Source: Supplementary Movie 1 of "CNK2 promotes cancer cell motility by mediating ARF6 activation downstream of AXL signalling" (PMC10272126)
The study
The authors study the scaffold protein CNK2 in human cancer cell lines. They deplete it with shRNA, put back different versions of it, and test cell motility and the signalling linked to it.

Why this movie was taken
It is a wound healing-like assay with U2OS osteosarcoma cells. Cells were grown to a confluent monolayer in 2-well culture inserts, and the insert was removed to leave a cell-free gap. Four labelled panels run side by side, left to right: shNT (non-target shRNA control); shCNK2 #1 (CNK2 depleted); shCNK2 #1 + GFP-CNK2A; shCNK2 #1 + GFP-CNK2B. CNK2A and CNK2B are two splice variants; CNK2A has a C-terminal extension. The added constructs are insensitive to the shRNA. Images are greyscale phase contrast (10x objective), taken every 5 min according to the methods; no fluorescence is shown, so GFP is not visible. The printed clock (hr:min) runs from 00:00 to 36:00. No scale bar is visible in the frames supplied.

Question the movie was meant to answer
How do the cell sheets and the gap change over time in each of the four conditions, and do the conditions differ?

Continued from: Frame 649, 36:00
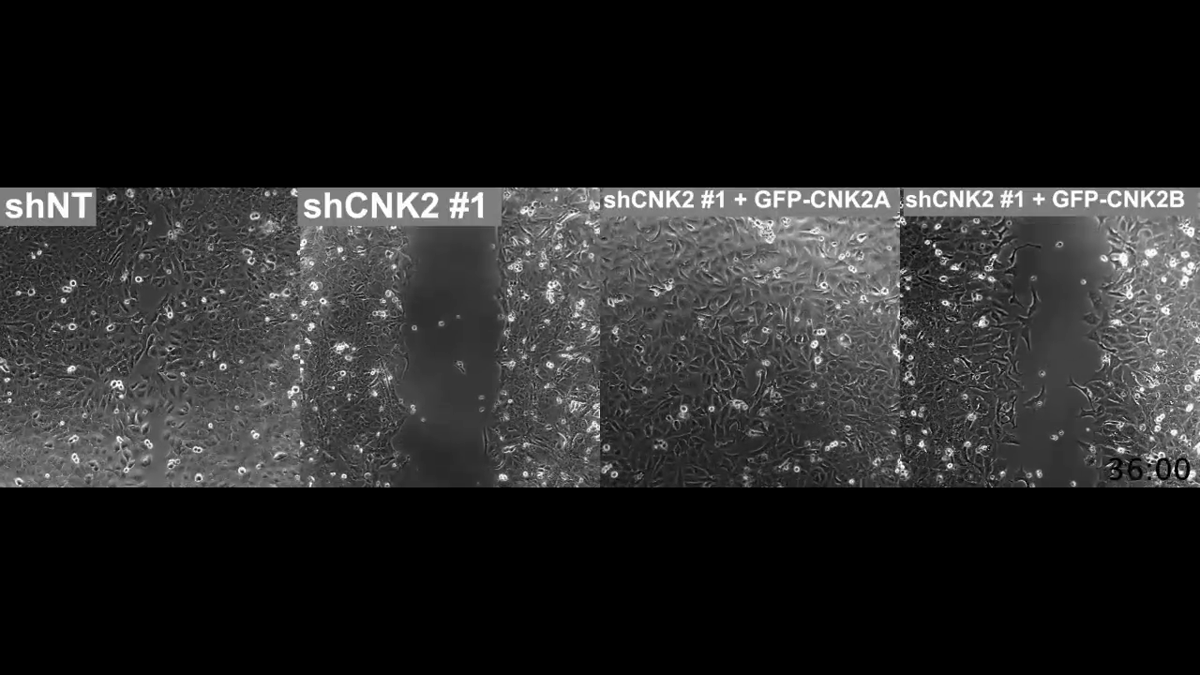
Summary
U2OS cells facing open substrate must polarise outward, protrude, grip and pull forward. All four sheets pass through a lag. Control and CNK2A fronts begin to move by about 02:30 and CNK2B by 04:30. The control sheets then crawl in fairly cohesively: they narrow the gap by nearly half by 16:05, begin joining around 27:45–28:55 and are almost sealed at 36:00. CNK2A cells advance raggedly, halve their gap by about 12:25, bridge it in places after 19:25 and leave only two small pockets at 36:00. CNK2B cells keep close to the control until about ten hours, then slow; their gap is about a third narrower at 16:05 and still 40–50% open at the end. Depleted cells creep, narrowing their gap by only about a quarter, mostly from one side. Cells round up, pair and flatten in the control, CNK2A and depleted sheets, most likely dividing. Division therefore does not substitute for migration. CNK2 probably supports protrusion, polarity or traction, but phase contrast cannot identify which.

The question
The conditions clearly differ. CNK2A and control both nearly close, CNK2A sooner; CNK2B follows, then depleted. The 00:00, 12:25, 16:05 and 36:00 frames show this; 02:30 shows little difference at first. The depleted gap started about a fifth narrower yet stayed open, so its smaller advance is not a starting-width effect. Near-complete rescue by CNK2A argues against an off-target shRNA effect. Two companion movies repeat the order: control and CNK2A close by 36 hours, depleted does not. Yet in one of them depleted cells narrow their gap by about 60%, as far as CNK2B cells do here. The apparent partial rescue by CNK2B may therefore be field-to-field variation. Here there is one field per condition and one hairpin, and expression is unseen.

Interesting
1. CNK2B cells match the control at first, slow after about ten hours and again after about 29 hours, although space remains and slender border cells still reach outward. They may polarise without persisting or pulling followers along. Fairly sure of the slowing, unsure of the cause. Test: track single cells, match GFP levels, and image adhesions and traction forces.

2. An attached body in the control gap opens into several spread cells by 08:50 and is later absorbed, whereas the anchored cell in the depleted gap stays put for 36 hours. The defect could be cell-autonomous, but these few cells may be damaged, so confidence is low. Test: seed viable cells sparsely, then measure spreading and speed; mix labelled depleted and control cells.

3. CNK2A cells enter as elongated, loosely coordinated individuals, while control cells advance more cohesively. CNK2A may raise motility or weaken cell–cell coordination, or lower density may explain it: the CNK2A sheet has roughly a tenth to a quarter fewer cell bodies per area than the others by a crude count. In another companion movie, CNK2A added to undepleted cells closes the gap by about 12 hours, while added CNK2B stays close to uninfected cells, which favours raised motility. Sure of the pattern, unsure of the cause. Test: match density and expression, measure neighbour velocity correlation, and stain cadherins.

